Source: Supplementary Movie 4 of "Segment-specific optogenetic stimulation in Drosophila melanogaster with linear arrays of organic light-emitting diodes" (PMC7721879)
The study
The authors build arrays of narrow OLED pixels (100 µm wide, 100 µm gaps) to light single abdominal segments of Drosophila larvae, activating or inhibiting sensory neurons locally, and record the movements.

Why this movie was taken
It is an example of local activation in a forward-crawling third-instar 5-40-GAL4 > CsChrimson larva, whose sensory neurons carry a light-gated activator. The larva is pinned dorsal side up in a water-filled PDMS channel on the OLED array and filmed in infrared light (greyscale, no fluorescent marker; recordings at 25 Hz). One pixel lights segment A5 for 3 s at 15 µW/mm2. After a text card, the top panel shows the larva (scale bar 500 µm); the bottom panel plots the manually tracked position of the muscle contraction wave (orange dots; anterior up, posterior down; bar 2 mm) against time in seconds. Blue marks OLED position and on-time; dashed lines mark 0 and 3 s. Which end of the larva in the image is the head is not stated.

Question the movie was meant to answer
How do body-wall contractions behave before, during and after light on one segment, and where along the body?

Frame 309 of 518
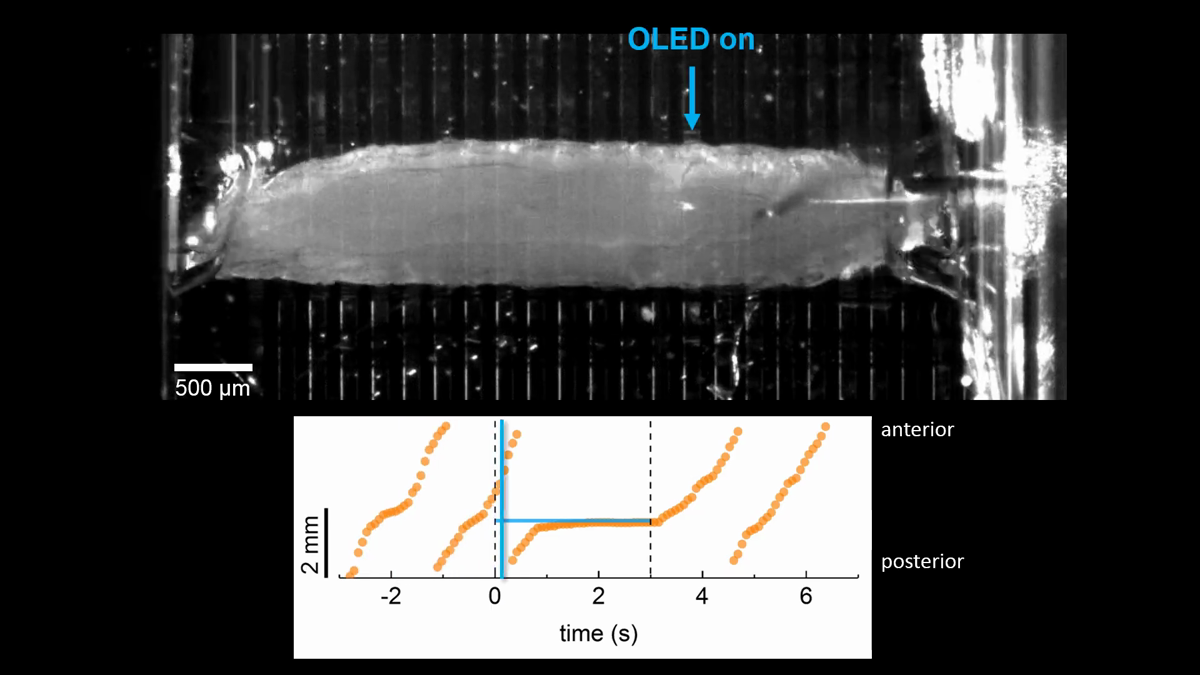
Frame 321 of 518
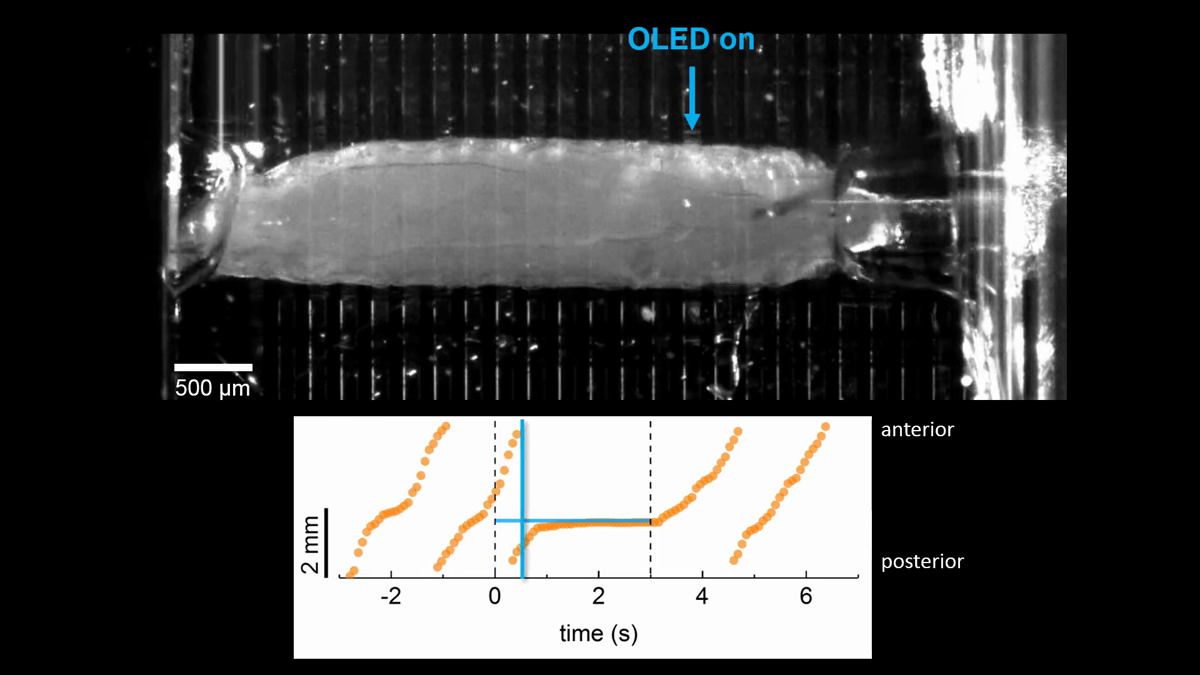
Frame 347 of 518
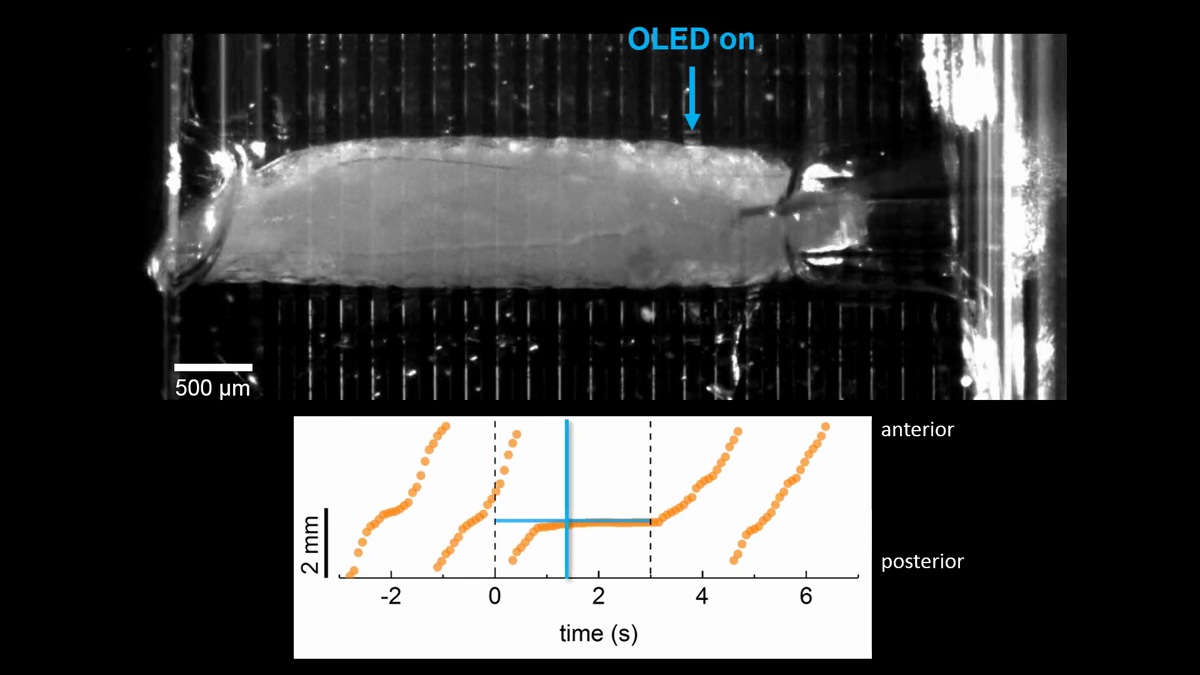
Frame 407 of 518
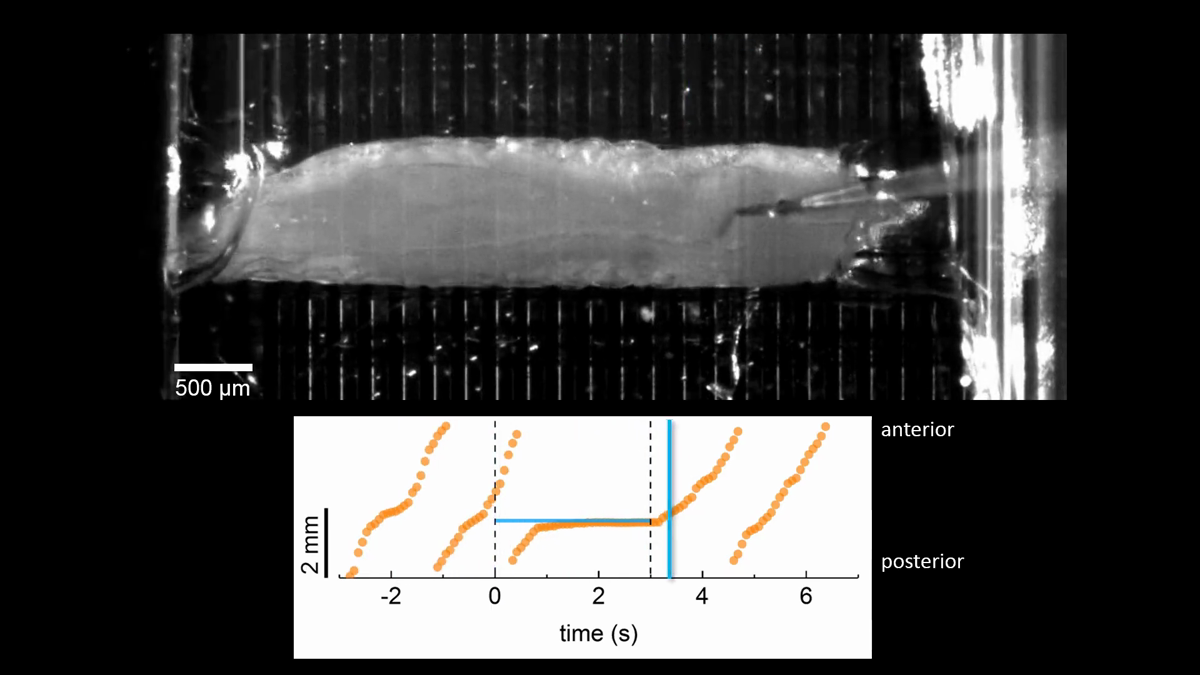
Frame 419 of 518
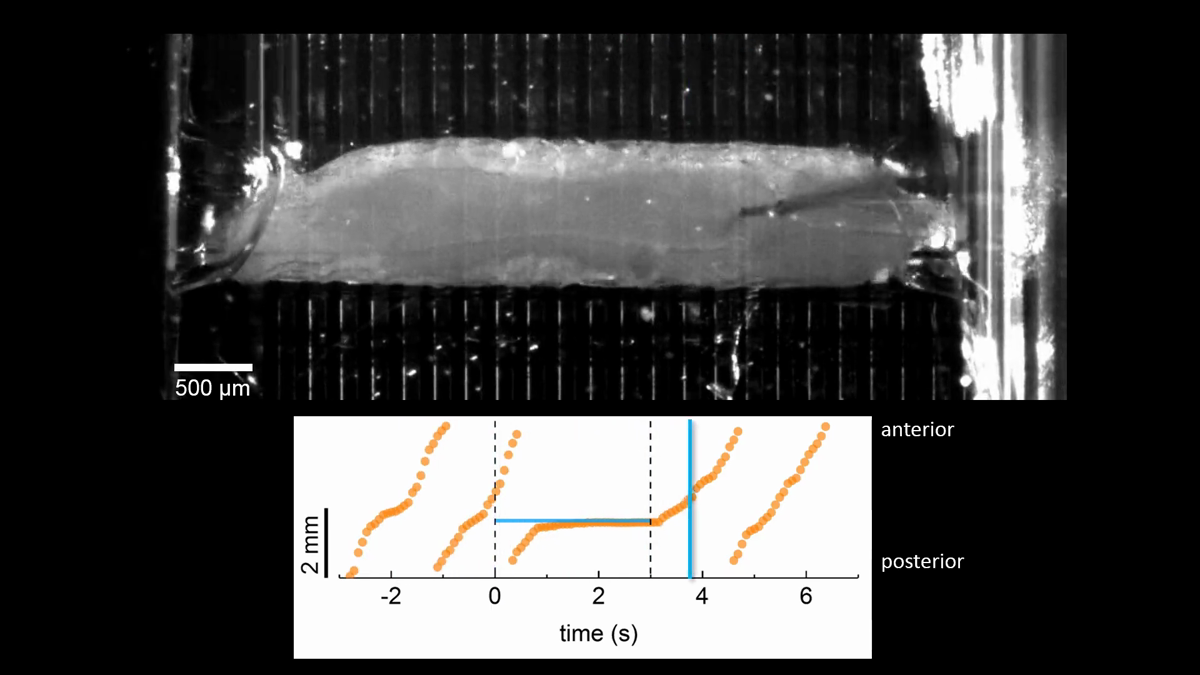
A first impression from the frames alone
A hidden tail cycle during the stall? The tail re-shortens about one normal period after the third cycle began. Seen: while the tracked front is held behind A5, the tail shortens to a first peak (about frames 340-347), gives back about 0.2 mm by about 1.8 s, shortens again to its most drawn-in position near frame 384 (2.6-2.7 s), then lengthens. Tail onset of the third cycle was at about 0 s, so the second shortening starts about 1.8 s later, close to the unlit interval of about 1.7 s and the later fourth-to-fifth interval. Inference: the initiating circuit may have kept cycling and produced a small contraction that could not propagate. The earlier reading, that initiation waits for the previous wave to near the head, would then hold only for waves that leave the tail. One event cannot separate this from irregular motor drive, and the next onset (about 4.3 s) does not fit a fixed clock exactly.

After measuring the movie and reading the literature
Tail squeezes again while a crawl wave stalls
In the one light-stalled crawling wave shown, in one fly larva, the segments behind the lit segment relaxed and then drew in a second time before the light went off; what drove this was not tested, and it does not show that a hidden crawling clock kept ticking.

What is missing comes first: this is 1 stall in 1 larva, no other opened movie repeats the condition, and no neural or muscle activity was recorded. Cause is therefore untested.

A crawling larva sends a contraction forward from its tail. Here light on A5 held one such wave. The first reader saw the tail shorten, ease, and shorten again, and asked whether the tail circuit had kept cycling.

The double shortening is real. With duplicate frames removed and time read from the movie's cursor, the posterior body edge reaches a first trough at 1.2-1.4 s, returns 0.17 mm by 1.7 s, then draws in 0.35 mm to its most forward place at 2.6-2.7 s (kymographs). Substrate marks do not move. The tip hardly shares the return, and one lower-band tracker showed a smaller one.

The first half has an ordinary reading. While the edge slides back, dorsal tissue just ahead of it continues forward by 12-14 px. That fits relaxation behind a front still advancing into A6/A5, and Fig. 5a marks A6 at 1.0 s and A5 at 2.0 s. A change in the water film over the pin at the same moment may have contributed.

The second half is less ordinary. The edge draws in again while the tissue next to the lit segment is still until 2.5 s; that tissue then moves forward 6-8 px, and the edge starts to release at about 2.8 s, some 0.15 s before the light-off label. The label could not be checked, and the late tissue motion may be passive.

The drive is inference: most likely local or irregular drive from sensory activation, since this driver evokes sustained contraction under whole-animal light, less likely an aborted wave. The clock argument came out weak: onset intervals are about 1.25, 1.7, 2.55 and 1.75 s. Neighbouring tissue followed after 0.75 s rather than about 0.1 s. In Movie 5, under another protocol, 0 of 3 holds show a clear second trough.

The paper plots only the front; Figs 2, 4, 6 and 7 were not viewed. The nearest opened work halted waves by silencing motor neurons and saw resumption from the halted place; a model allows several waves under sustained drive. What is left as new is one posterior re-contraction behind a halted wave.

Verdict: observation confirmed; local re-contraction supported in this event; hidden clock not shown. Longer stalls with posterior motor-neuron imaging would decide.

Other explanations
A) Free-running clock (about 8%, within the new-cycle share). Tail onsets about -1.2, 0.05, 1.75, 4.3 and 6.05 s (read) give intervals 1.25, 1.7, 2.55 and 1.75 s; troughs about -2.35, -0.72, 1.3, 2.7, 4.9 and 6.5 s give 1.6, 2.0, 1.4, 2.2 and 1.6 s. Only two of four onset intervals are near 1.7 s, one of them being the event in question.
b) Water film or pin (about 15%). The pin fades into view from 1.39 to 1.68 s, the moment of the give-back, and in cycles 5 and 6 also as the tail lengthens. Part of the dark edge may be a contact line, and the upper crescent thickens by frame 384. Against: tissue moves the opposite way; pin signal is nearly flat (about 68-76) through the second shortening; the tip also draws in.
c) Hydrostatic effect of head movement (about 10%). The head end moves during the stall; phase was not quantified.
d) Drift, splices, duplicate frames: excluded by the static controls and de-duplication.

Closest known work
Nearest: PMC3247229 (opened, passages): NpHR inhibition of motor neurons halts forward waves, which resume from the halted position. Same: an optically halted forward wave. Differs: motor inhibition instead of sensory activation; no posterior re-contraction behind the halt in the passages read, and restart is argued not to be de novo. Left as new: only the single re-contraction behind the halt.
PMC3616270 (opened, passages): CPG model in which sustained input of intermediate strength yields multiple waves. Same: a basis for repeated starts. Differs: model, no local sensory block in the passages read.
PMC10409504 (opened, passages): stride time varies mostly through the interwave phase; a figure caption lists a posterior-synchronous motor state. Differs: no halted wave.
PMC11965661 (abstract only): activity that fails to propagate is frequent in first instars; differs in stage and preparation.
PMC4637366 (opened by keyword only, no match).

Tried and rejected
Threshold edge tracking jumps when the pin brightens (797 to 858 px at 1.45-1.52 s), so a dark-ring tracker and kymographs were used. The ring tracker fails in cycles 1, 5 and 6 and after 3 s, so those onsets and troughs were read from tip traces and kymographs, and are approximate. The rows 270-280 tracker shows a much smaller give-back (about 9 px) than the kymograph of the same rows. Optical flow showed little beyond the moving contour and was not relied on. Patches at rows 300-335 were stationary and uninformative. Forward-backward tracking error is up to 11 px for some patches near the edge; quoted values are from 720-740 px, where the upper band erred by under 1 px but one lower-band patch by 8 px. The pixel's light was not visible, so overlay timing could not be checked.

